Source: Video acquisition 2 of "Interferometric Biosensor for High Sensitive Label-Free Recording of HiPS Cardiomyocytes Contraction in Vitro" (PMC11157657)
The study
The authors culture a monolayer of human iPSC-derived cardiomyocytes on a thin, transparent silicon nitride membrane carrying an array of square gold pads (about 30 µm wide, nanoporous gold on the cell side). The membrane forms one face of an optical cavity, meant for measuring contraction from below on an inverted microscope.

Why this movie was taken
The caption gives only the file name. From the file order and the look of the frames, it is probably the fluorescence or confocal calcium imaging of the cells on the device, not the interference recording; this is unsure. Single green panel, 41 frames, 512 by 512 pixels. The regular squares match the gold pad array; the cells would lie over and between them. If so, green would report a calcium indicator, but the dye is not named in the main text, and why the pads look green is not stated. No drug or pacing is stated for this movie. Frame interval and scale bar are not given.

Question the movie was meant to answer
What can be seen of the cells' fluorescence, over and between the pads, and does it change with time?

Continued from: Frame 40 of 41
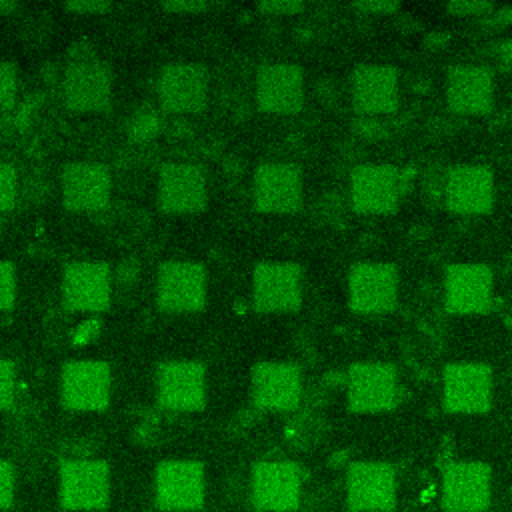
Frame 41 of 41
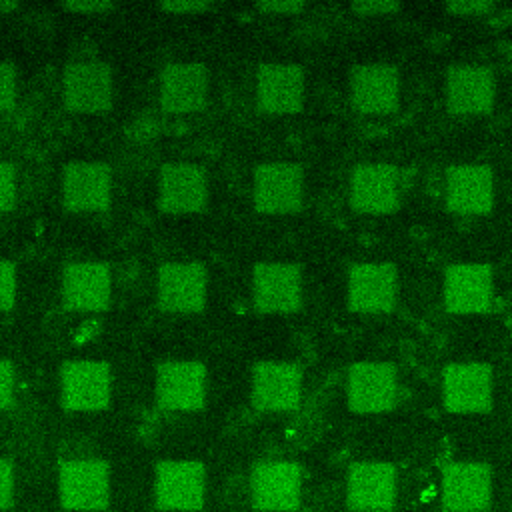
The cardiomyocytes enter the quiet phase after their sixth beat, and what remains is slow recovery in the upper half. The lagging patch between two upper pads loses about two thirds of its remaining glow, as do cells beside the upper edges of the sheet, while granules in the tissue stay at rest. If this is a calcium indicator, SERCA and the sodium-calcium exchanger are probably finishing clearance there after mechanical return is over, and glow that outlasts movement is hard to explain by focus. The spindle cell dims slightly, and the debris-like granules persist.

Across the movie, cells between pads brighten six times, about every seven frames, rising fast and fading more slowly, as expected of beating tissue. The rise begins before most of the movement and the glow ends after it, so calcium is probably the main cause, with tissue sliding added during the peak. The pads as a group never change, so cells above the gold stay hidden, and nothing here shows whether the rhythm is spontaneous or paced.

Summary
Human iPSC-derived cardiomyocytes normally beat when an action potential opens L-type calcium channels, ryanodine receptors release stored calcium and the myofilaments shorten; SERCA and the sodium-calcium exchanger then clear the calcium. Gap junctions spread excitation between cells. In this movie the sheet between the gold pads brightens six times, peaking at frames 3, 10, 17, 24, 31 and 38 (no frame interval is given). Each rise takes a small fraction of a frame, the signal falls to half about one and a half frames after onset, and residual glow drains over the next few. The cells then rest at an unchanging baseline, and frame 41 closely resembles frame 1. Every onset is caught as a level strip of lit cells at the bottom of the preceding frame (2, 9, 16, 23, 30, 37). Top-to-bottom scanning explains these strips and the uneven fading, and gives beat intervals of 6.9 to 7.04 frames, mean 6.96. Contraction slides granules in the tissue by up to about 3 µm at and just after each peak, and they return within about two frames. If the signal is a calcium indicator, these are repeated transients with little beat-to-beat variation.

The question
The movie answers largely yes between pads and no over them. Between pads, cell signal clearly changes with time: it is weak and patchy at rest (frames 1, 41), about doubled at peaks (frame 24) and partly recovered in between (frame 11). Over the pads no cell response appears. Pad brightness averaged over each row stays within about 1%, and the pads neither move nor blur, so their dimming and dark rims at peaks are contrast and shading beside opaque gold. Another recording from this study also shows the gold as opaque. A few lower pads do rise or fall by about 3 to 5% with the beats, in opposite directions, perhaps because membrane bending shifts the interference that the device is built to read. Cells brighten before most granules move (frames 30, 37) and glow after they have returned (frames 26 to 29), which favours a real calcium change, but the dye is unconfirmed and movement still alters cell shapes at the peaks. Whether the rhythm is spontaneous or paced cannot be told.

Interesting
1. One round patch between upper pads peaks a frame after the sheet and keeps its glow after its neighbours darken (frames 12, 19, 26, 33, 40). Smaller round patches also peak late. They may be nuclei, because nuclear calcium lags and decays slowly in rat ventricular myocytes (PMC6373492), or cells with weak SERCA activity, or parts carried in by contraction. The lag is reproducible; its cause is uncertain. Faster imaging with a nuclear dye and a contraction blocker would test this.

2. The spindle cell outshines its neighbours at peaks (frame 24), where it reaches the recording limit, then turns granular (frame 33). It could be a cardiomyocyte with a large transient, heavy dye loading or a non-myocyte coupled to the sheet. Its response is clear, its identity a guess. Troponin and fibroblast-marker staining with dye-transfer tests would help.

3. Some patches between pads stay dark even at peaks (frame 24); one beside an upper pad gains only about a fifth of the typical rise. They could be gaps in the sheet, unloaded cells or uncoupled cells, which would affect force on the membrane. Confidence is low. Membrane and nuclear dyes, connexin-43 staining and z-stacks would distinguish these.

